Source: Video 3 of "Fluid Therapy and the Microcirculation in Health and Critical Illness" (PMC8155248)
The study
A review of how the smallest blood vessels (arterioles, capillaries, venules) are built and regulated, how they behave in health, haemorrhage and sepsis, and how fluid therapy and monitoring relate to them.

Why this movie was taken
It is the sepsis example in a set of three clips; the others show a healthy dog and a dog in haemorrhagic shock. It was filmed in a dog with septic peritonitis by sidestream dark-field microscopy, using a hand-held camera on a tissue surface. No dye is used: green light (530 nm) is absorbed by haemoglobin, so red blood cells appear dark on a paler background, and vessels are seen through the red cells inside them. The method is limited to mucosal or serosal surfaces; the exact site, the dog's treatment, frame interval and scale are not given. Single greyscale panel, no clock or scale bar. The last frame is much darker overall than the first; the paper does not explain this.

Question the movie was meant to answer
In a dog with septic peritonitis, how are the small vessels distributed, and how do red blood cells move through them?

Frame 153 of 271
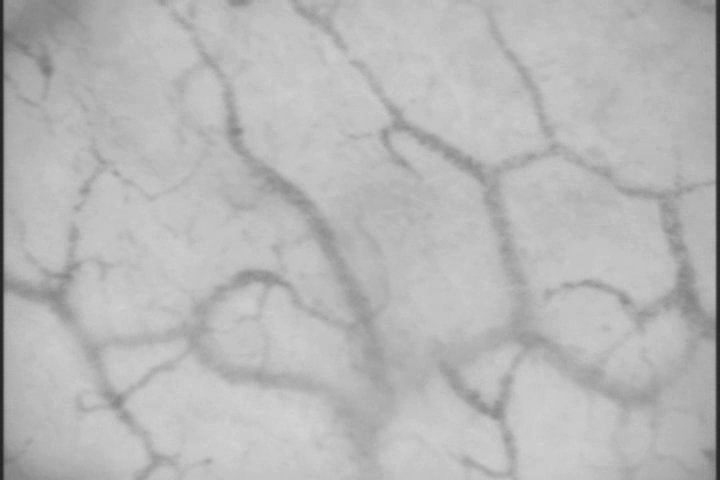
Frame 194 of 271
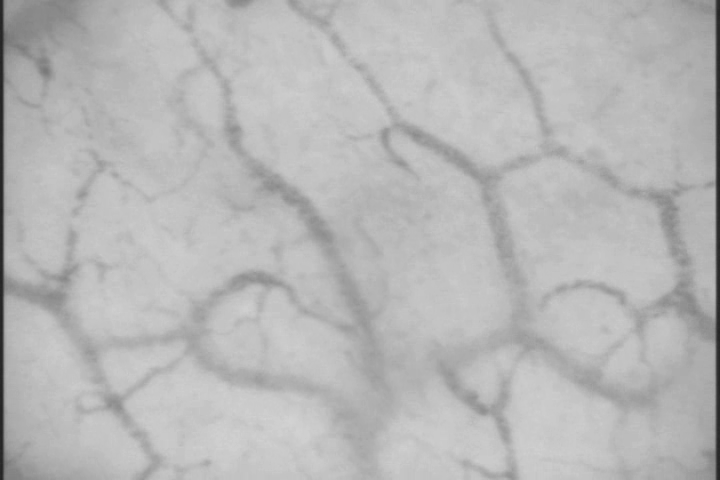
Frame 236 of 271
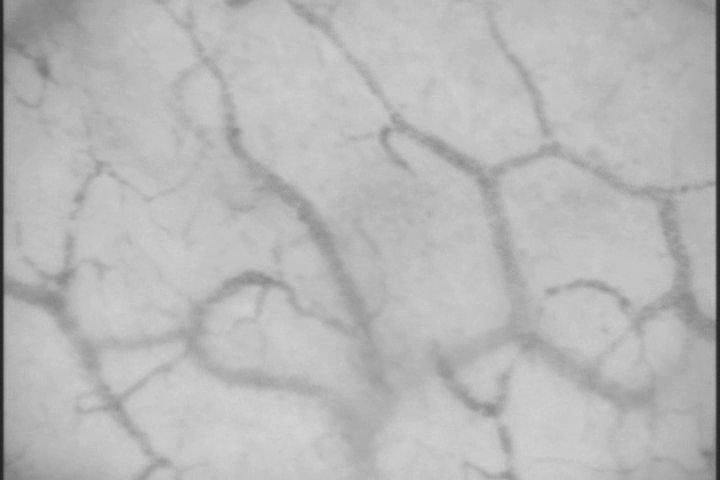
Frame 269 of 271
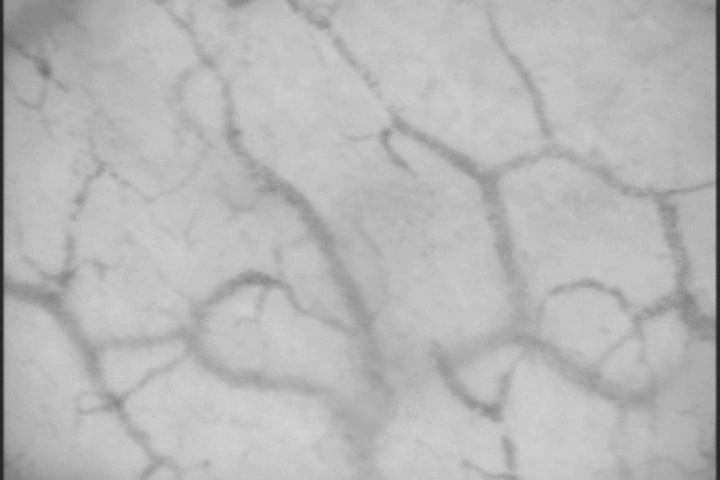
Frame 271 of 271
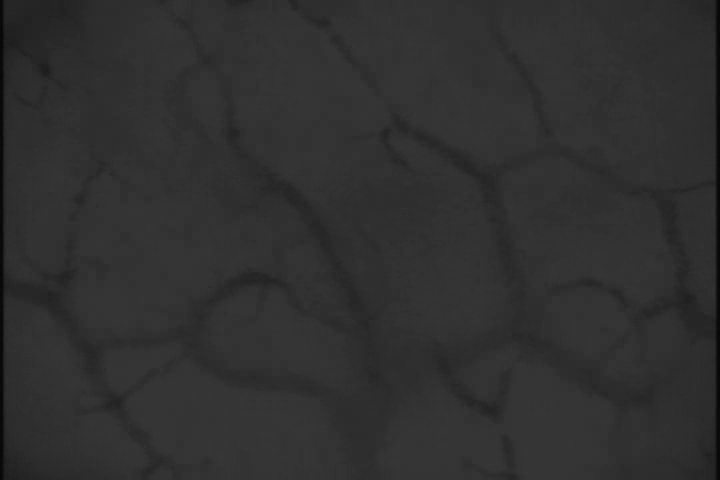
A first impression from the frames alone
Red cells change outlet at one capillary fork, leaving a long-lived plasma gap in the abandoned branch. Seen in frames and notes: cells first run from the junction-side arm through the apex into the lower vessel. That vessel then nearly stops, and by about frames 210-218 the two arms form one continuous curve of cells. From about frame 233 the lower column is detached from the apex, and it stays detached through frames 248-269. No calibre change is visible at the fork. Inference: the two outlets have nearly equal driving pressures, so a small change downstream can switch the branch that receives cells. Established: red cells at a fork tend to favour the faster daughter, and low flow with rouleaux or stiff cells raises resistance, so the switch could reinforce itself. A temporary plug beyond the field would look the same. Perfusion loss here would then be a switchable flow state as well as a fixed blockage.

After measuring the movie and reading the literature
Red cells swap exits at one small fork
At one sluggish vessel fork in one septic dog, red cells nearly stopped leaving by one exit just as they began to creep into the other, long-stagnant exit; when the first exit moved again it took no new cells, leaving a clear gap.

This is one event, at one fork, in one dog. Its cause was not tested: pressure, plasma and the downstream vessel cannot be seen, and neither of the two other movies shows the same exchange.

In a dog with septic peritonitis, a small Y-shaped vessel hangs below a junction of larger vessels. The right arm takes cells from that junction, the left arm opens into the wide vessel beside it, and a third vessel leaves the apex downwards. The larger vessels converge, so the Y looks venule-fed (inference); "capillary" is uncertain.

The first reader's observation holds. After registration, cells pass from the right arm into the lower vessel at about 0.6 pixels per frame while the left arm, full of cells, hardly moves. At frame 187 (182-191) the lower vessel nearly stops. At frame 193 (189-198) the left column starts to creep out. The intervals overlap, so which came first is unknown. Afterwards the outlets trade off: over four successive blocks, left outflow is greatest when the lower vessel is slowest. Four blocks are few, and no such link existed earlier, when the lower vessel never came close to stopping.

One detail changes the reading. The clear gap opens at frames 220-245, when the lower column moves on again, carrying its landmarks about 11 pixels, and no cells follow. The branch is therefore not simply abandoned: plasma probably enters it without cells, an extreme of plasma skimming. That is inference. Left outflow falls as the lower vessel recovers, which argues against a self-locking switch. Near-equal driving pressures are plausible but unmeasured.

Several measurements limit the account. Cells collect at the lower end from about frame 187, so a hold-up downstream fits as trigger. One large vessel also slowed at 189-225, although it had done so before without a switch. The left column narrowed by about 3 pixels. The apex darkens late, but only to its earlier level, so a packed clump is not demonstrated. Focus was steady.

In the haemorrhagic-shock clip, both limbs of the fork measured gain cells: refilling, not exchange. The healthy clip could not be read. No link to sepsis can be claimed.

The source paper speaks only of density and heterogeneity; its still of this field is cropped above the fork. Switching perfusion in sepsis, opposed outlet fluctuations and multiple flow states are known. What remains is one timed example of a known kind.

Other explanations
These are not exclusive.
1. Transient downstream hold-up or competing inflow at the lower junction, as trigger: about 45%. For: cells darken the lower end from ~187 to 240 and a side branch joins there. Against: no plug seen. Not testable, outlet leaves the field.
2. Cohesive cell clump at the apex keeping cells out of the lower vessel: about 20%. For: a blunt dark mass at the mouth from ~222. Against: apex darkness only returns to its earlier level (box 18.5 at 180, 22.7 at 260, 20.5-23.6 at 20-160), so excess packing is not shown.
3. Pale cell at the left-arm mouth released at ~193: about 10%. For: a pale spot waits there from ~160 and then moves in. Against: the left arm was static before it appeared.
4. Wall closure at the lower mouth: about 10%. Column widths nearby are stable, but the wall in the gap is invisible, so not excluded.
5. Probe movement or pressure: about 10% as trigger. Image shifted 2-3 px at 150-170; the large left-centre vessel slows to 0.65-0.83 at 189-225. Against: it was 0.69 at 99-117 without a switch; central vessel, arc and loop show no clear step. Focus as whole explanation: under 5%.
6. Encoder or splice: under 3%. No duplicates; similar ~18-frame periodicity occurs in the healthy clip, pulse or encoder not separated.

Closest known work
Nearest opened: PMC3224481, sepsis review: stopped or intermittent capillaries may be perfused minutes later and the reverse. Same: perfusion switches with time. Differs: no record of one fork's two outlets.
PMC6750893 (opened): outflow velocities at divergent forks fluctuate with negative correlation because cells alternate. Same: trade-off between outlets. Differs: its example of this is a simulation of brain networks, without a near-stop and lasting gap.
PMC9270315 (opened): model; plasma skimming plus haematocrit-dependent resistance give multiple steady states and oscillations. Differs: theory, other layout.
Abstracts only: PMC4552763 (all cells may enter one branch), PMC5355999 (aggregate partition), PMC11480766 and PMC13351919 (lingering at forks).
Left as new: one timed in vivo example in a septic dog of near-stop, takeover by a stagnant outlet, then renewed motion without cells.

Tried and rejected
Focus change: rejected. Drift: corrected; features move 13-18 px against tissue. Splices or duplicates: none found; fades excluded. Constant partition of cells: rejected. Field-wide step: not seen in central vessel, arc or loop, but seen as a dip in the large left-centre vessel. Apex crowding: withdrawn as evidence, darkness only returns to baseline. Repeat in haemorrhagic shock: my first reading of redistribution between limbs withdrawn, both limbs gain cells. Right-arm speed: cross-correlation too noisy to test as driver. Healthy forks: streaks unreadable. Hook near (385,130): mostly pulse-like tissue motion, not counted.

